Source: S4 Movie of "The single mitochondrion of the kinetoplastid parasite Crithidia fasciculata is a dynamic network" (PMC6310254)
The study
Each cell of this mosquito parasite has only one mitochondrion. The authors label it with a fluorescent protein and examine its shape through the cell cycle in fixed cells and over time in live cells, in both the swimming form (nectomonad) and the adherent, non-motile form (haptomonad).

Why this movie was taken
It is part of the live imaging of haptomonads, which stay attached to the dish. It shows one adherent cell expressing mitoGFP, a GFP targeted to the mitochondrial matrix; no drug treatment is mentioned. Nothing else is labelled. Each frame is a maximum projection of a laser scanning confocal Z-stack at 27°C. Colours code depth, not different markers or brightness; the paper does not say which colour is nearer. Single panel, 22 frames. Stacks on this microscope were taken every 12–30 s; the exact interval for this movie is not given, and no clock or scale bar is visible in the first and last frames.

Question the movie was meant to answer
Does the form of the mitochondrion in a live adherent cell change over time, and if so, how?

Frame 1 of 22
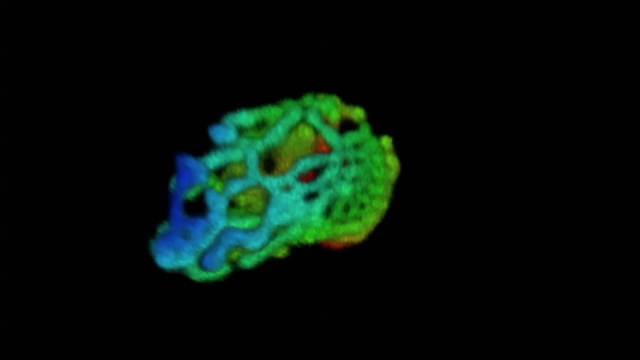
This haptomonad, a Crithidia cell anchored to the dish, packs its single mitochondrion into a branched network spanning much of the cell body. MitoGFP fills the matrix, so it maps the organelle's interior; the gaps are matrix-free space, which the unlabelled nucleus and other organelles could occupy. In trypanosomatids generally, the mitochondrion lies largely beneath the microtubule-lined cell surface and holds the kinetoplast, its mass of mitochondrial DNA, near the flagellar base. Neither the kinetoplast nor the flagellum can be identified here.

In many eukaryotes, dynamin-family proteins divide and fuse mitochondria, while cytoskeletal forces move and stretch them. The movie asks whether a lone mitochondrion also remodels in a living cell, or keeps a fixed form until division.

At this moment the organelle combines two architectures. Across one half, thick tubules branch and rejoin around large openings, and one tubule seems to end blindly. Toward the broader, rounded end they merge into a sheet pierced by many small pores, perhaps a tightly meshed network. Branches at different depths show through the openings, consistent with a network wrapped around the cell's interior. Because this is a projection, some apparent junctions may be crossings, and one frame cannot tell stable loops from changing ones.

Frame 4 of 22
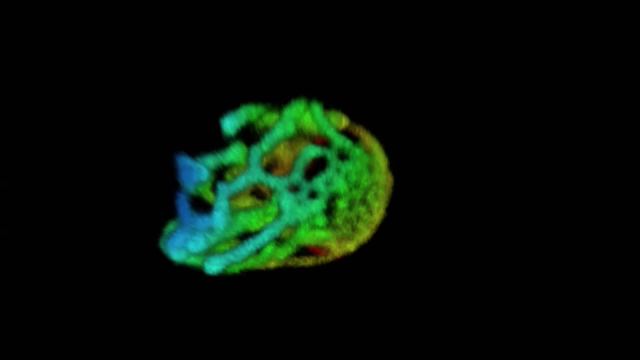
The mitochondrion is remodelling within a few stacks, so its loops are not fixed. The narrow-end strut thins and parts between its two swollen ends by the last stack. Nearby, a tubule that linked the narrow-end sheet to the central branch point seems to stop short of it, with a gap that deepens over two stacks. Matrix signal there still stays above half of its neighbours', so a thin neck or close contact is as likely as fission. Because both pieces stay attached elsewhere, these breaks would open loops without freeing a fragment.

Around the rounded end, the rim separates from the neighbouring tubules and is then bridged again, enclosing a wide hole that shrinks within one step to a slit under a smooth arc. Break and fusion could do this, though the cell may also have tilted.

The blind-ended branch straightens and lengthens while the sheet at its base narrows, so membrane may be flowing from sheet into tubule, perhaps pulled by the cytoskeleton. Pores in the meshed region also change size and position.

Matrix GFP cannot distinguish scission from a neck too thin to detect, and an overall depth shift suggests some drift.

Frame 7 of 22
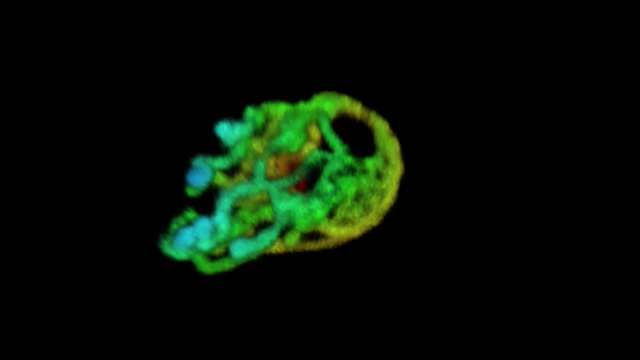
The mitochondrion reopens the slit beside the rounded-end rim into a large hole, roughly nine times its starting area and empty through the imaged depth, so matrix has withdrawn there rather than merely being hidden by overlap. Meanwhile the rim thins to a thread between two swellings, then thickens into a continuous tubule. Matrix and membrane probably flow back into the neck, although brief scission and refusion is possible. Since a neck can nearly vanish and recover, the earlier rim break is weaker evidence for fission and fusion.

The narrow-end strut gap persists and widens as its lower arm disappears, and the matrix signal there falls to background, the clearest disconnection so far. In contrast, the tubule that had stopped short of the central branch point touches it again within one step and then runs into the upper flank instead. The branch point's upper arm loses its link to the diagonal tubule and stands as a short stub. No separate mitochondrion is evident, because the upper piece still joins the network through the upper flank.

The blind-ended branch holds its length at first, then shortens and gains a bulbous tip, so its extension was reversible. Retraction under membrane tension or loss of a cytoskeletal attachment could explain this.

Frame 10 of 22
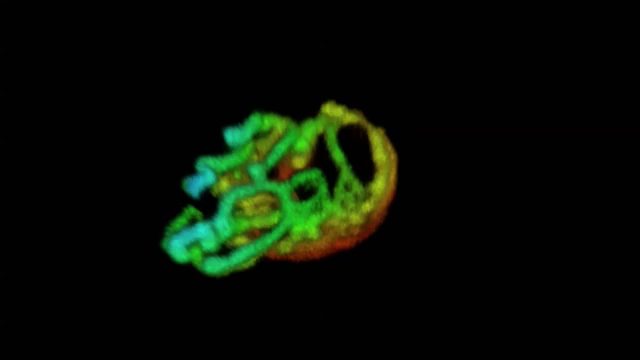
The mitochondrion is converting sheet into tubules and rewiring them. The broad sheet along the upper flank resolves into separate tubules, and a cleft cuts into the pore-filled mesh. The strand that ran from the central branch point to the strut beside the large hole lets go of the strut while staying joined at the branch point, and curls into a small closed ring. The ring encloses an opening that this strand already bordered, which lengthens and then shrinks to about half its area as the ring rounds up. So the loop was inherited and reshaped rather than made anew. Expanding pores that break through their bridges could free the strand in this way, with fission and local refusion as another route.

The short stub at the central branch point is joined by a diagonal tubule, then separated from it by a gap. That order suggests fusion followed by fission, though brief contact or a thinning neck remains possible.

The blind-ended branch extends again, most strongly midway, and its tip reaches the narrow-end sheet. This may be a search-and-connect step, but another tubule underlies the tip, so fusion is unproven. The older strut gap stays open, and the rim's depth shift probably reflects tilt or drift.

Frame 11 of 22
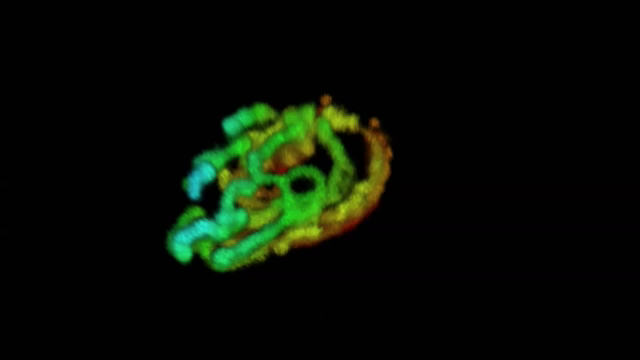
The mitochondrion seems to take apart its central junction within a single step. The left arm, previously continuous through the branch point, now ends as a blunt stump beside it, while the old stub lengthens and bends directly into the right arm. That pattern fits scission at one arm of a three-way junction. However, the two surfaces nearly touch and the matrix signal between them falls by only about a quarter, so a neck or unfused contact is as likely. The diagonal tubule again comes up against the stub's tip, so this contact is being made and lost repeatedly; refusion is possible but unproven.

The small ring persists with a smoother outline, and its meshed base fills into a more even sheet, so matrix remodelling also closes pores. Around the large hole, the rim breaks or thins beside the rounded end's upper segment, showing that this stretch remains vulnerable; the accompanying depth change makes scission less certain.

The long blind-ended branch draws back slightly from the narrow-end sheet, weakening the case that its tip had fused there.

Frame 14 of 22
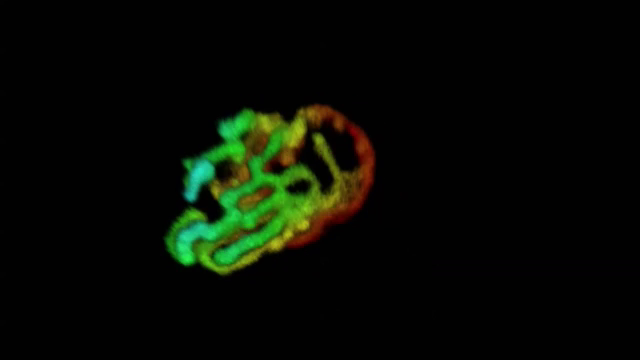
The mitochondrion keeps breaking and remaking connections, so its network is rewired without visibly fragmenting. The central junction rejoins one step after its apparent scission and stays joined, and its upper arm merges with the diagonal tubule, so repeated contact probably ended in fusion. That makes the earlier break either very brief or just a thin neck. Two upper-flank tubules also gain a link, seen in three stacks running. Below the junction, a second bridge now reaches the ring's base, although a deeper tubule may simply have risen there.

Beside the large hole, the strut loses its upper attachment, appears to touch it again, then stands straight and free-ended, consistent with scission, failed reattachment and recoil under tension. The nearby rim heals early and thickens into a smooth arc, with a thin, porous sheet between it and the strut.

The blind-ended branch extends, then retracts, exposing a separate tubule curving around its tip; the earlier contact was therefore probably overlap, not fusion.

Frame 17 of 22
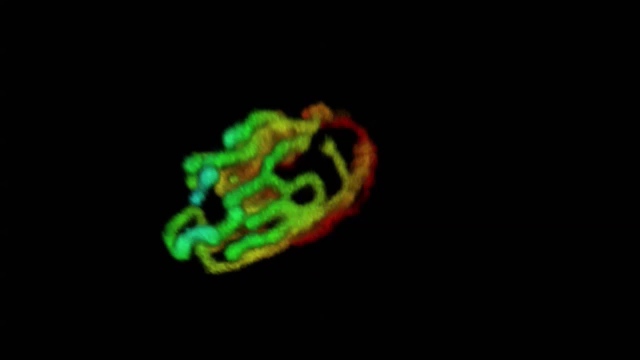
The mitochondrion keeps exchanging connections and turns more of its sheet into tubule. On the upper flank, the link gained in the last interval is lost: the upper tubule now has a free tip, while the lower one, formerly ending in a bulb, runs on toward the rounded end. This suggests fission at one site and fusion at another, although tilt could have exposed an existing tubule. The central junction persists, and its left arm still runs on to the narrow end. The second bridge below it separates within about two steps and leaves a blunt end, opening the loop it had closed.

The porous sheet beside the strut condenses into a thicker branch, probably as membrane and matrix flow into its edges. At the narrow end, a hole widens between the thick tubule and an outer arc; these lie at different depths, so they may be drawing apart or simply seen from a new angle. The strut stays free-ended after briefly nearing the upper rim.

The blind-ended branch shortens again. On the narrow side, a short tubule pinches into two beads across a persistent neck, a possible fission site not yet visibly cut. Rim continuity remains uncertain where its depth shifts.

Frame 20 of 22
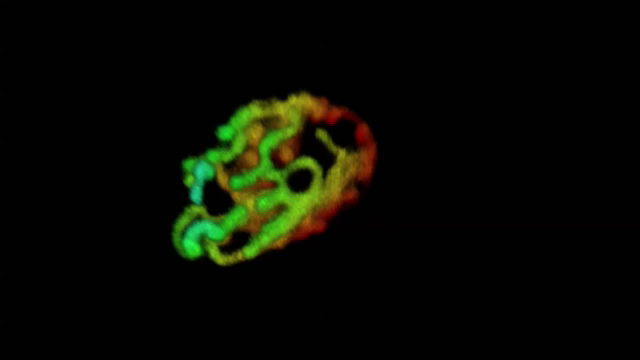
The mitochondrion loses its direct route from the narrow end to the central junction. The junction's left arm, which had run on to the narrow-end sheet, parts from it about midway through the interval. The narrow-end tubule swings to line up with the blunt stub below for one step, perhaps docking with it, then ends free of both. By the last stack a wide gap separates it from the left arm, now a stump, so fission is likely, although deeper tubules crossing below hide any thin bridge. The strut likewise arches into the upper rim for one step, then stands free and shortens, suggesting that reattachment did not survive tension.

Other links last longer: the central junction itself holds, its upper arm now runs into the upper rim, and the lower upper-flank tubule turns to meet its neighbour. The strut's base spreads from a porous mesh into a fuller sheet, so tubule-to-sheet conversion runs in reverse here, while the ring rounds and widens.

The beaded tubule thickens across its neck, so that constriction was not committed to fission. The rim's one-step gap lies at its depth extreme, probably where it left the imaged volume.

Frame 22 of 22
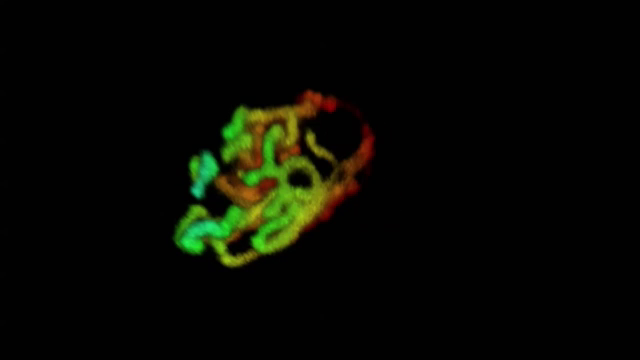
The mitochondrion is still cutting, joining and reshaping its branches, and no stable form has emerged by the end of the movie. The central junction's upper arm, which had run into the upper rim, is severed within a step and rounds into a free bulb, leaving the rim's half hanging beside it. The gap between the left arm and the narrow end stays open, so that break has lasted. The upper-flank tubule also loses its link to the beaded tubule, leaving two short stubs. The beaded tubule touches a deeper tubule for one step, then looks isolated, a candidate for a detached fragment, although a thin or unimaged connection could remain.

The strut lengthens to the upper rim, then is free and bent a step later, so it probably touched without lasting fusion. Its base thins and perforates until the strut, too, hangs by faint signal at most, a second candidate fragment. The straight branch opens into a hairpin loop while sheet fills in below the ring, showing both conversions at once. The far rim vanishes and returns as a thread, probably through depth shift. Overall, continual fission and fusion is the likeliest explanation, without cell division in view.

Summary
This attached Crithidia cell carries its mitochondrion as one matrix-filled network that it continually reshapes. At 12–30 s per stack, the 22 frames would span roughly 4–10 min, but the true interval is not given. At frame 1, thick tubules join broad, pore-filled sheet. By frame 4 a narrow-end strut is parting, and from frame 5 its gap is empty. A hole beside the rounded-end rim opens by frame 3, closes to a slit at frame 4 and is large again by frame 7. By frames 10–11 a strand lets go of the strut beside that hole and curls into a ring. The central junction may break at frame 11, then holds from frame 12. From frame 14 the strut mostly ends freely. Around frames 19–20 the junction's left arm parts from the narrow end and stays apart. By frame 22 the upper arm is a free bulb, and a beaded piece and the strut both look nearly detached. Fission and fusion probably alternate, with membrane flowing between sheet and tubule; late in the movie lost links stand out more than new ones. In Trypanosoma brucei, a dynamin-like protein is the identified mitochondrial fission factor and a mitofusin-like protein shapes the organelle (PMC5421789); neither is labelled here. No cell division is visible.

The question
Yes: the mitochondrion changes form from stack to stack, and the movie shows this clearly. Frames 1, 7, 11, 17 and 22 show sheet opening into holes, a ring forming, and branches lengthening, retracting and changing partners. The mechanism is only partly answered. Fission is best supported by the lasting strut gap (from frame 5), the left arm's separation (frames 20–22) and the severed upper arm (frames 21–22). The central junction's brief break (frame 11) is weak evidence, because the signal there fell by only about a quarter. Fusion rests on contacts that persist, such as the junction's upper arm with the diagonal tubule. Matrix GFP cannot exclude very thin necks or close contact without fusion, and depth shift makes the rim's gaps unreliable. Companion movies of other adherent cells and of a swimming cell also show changing networks, but this cell alone cannot show how often each event occurs.

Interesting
1. The network becomes less sheet-like, especially between frames 1 and 17, although some sheet refills. The projected outline also shrinks by about 30% from first to last frame while the organelle shifts steadily in depth, so tilt, cell shrinkage or loss from the imaged volume may contribute. I am fairly confident of the change in appearance, but not its cause, which could be physiological remodelling or light stress. Varying light dose and interval, with a membrane-potential dye and a cell-surface marker, would separate them.

2. The ring seen by frame 11 survives to frame 22 while neighbouring links turn over, and its opening can be followed back at least to frame 4, before the strand curled round it. It may encircle an organelle or be anchored to the cytoskeleton. Persistence is fairly certain; anchoring is a guess. Co-labelling the kinetoplast, flagellar base and microtubules, followed by electron tomography, would test it.

3. The narrow-side beaded tubule recovers from its constriction, yet at frame 22 it looks isolated, as does the strut. The "single" mitochondrion may briefly shed pieces that refuse. My confidence is low, since a thin bridge could be missed and the movie ends there. Photobleaching the piece would test matrix continuity, a membrane marker would reveal necks, and disrupting the dynamin-like protein would test whether fission is required.

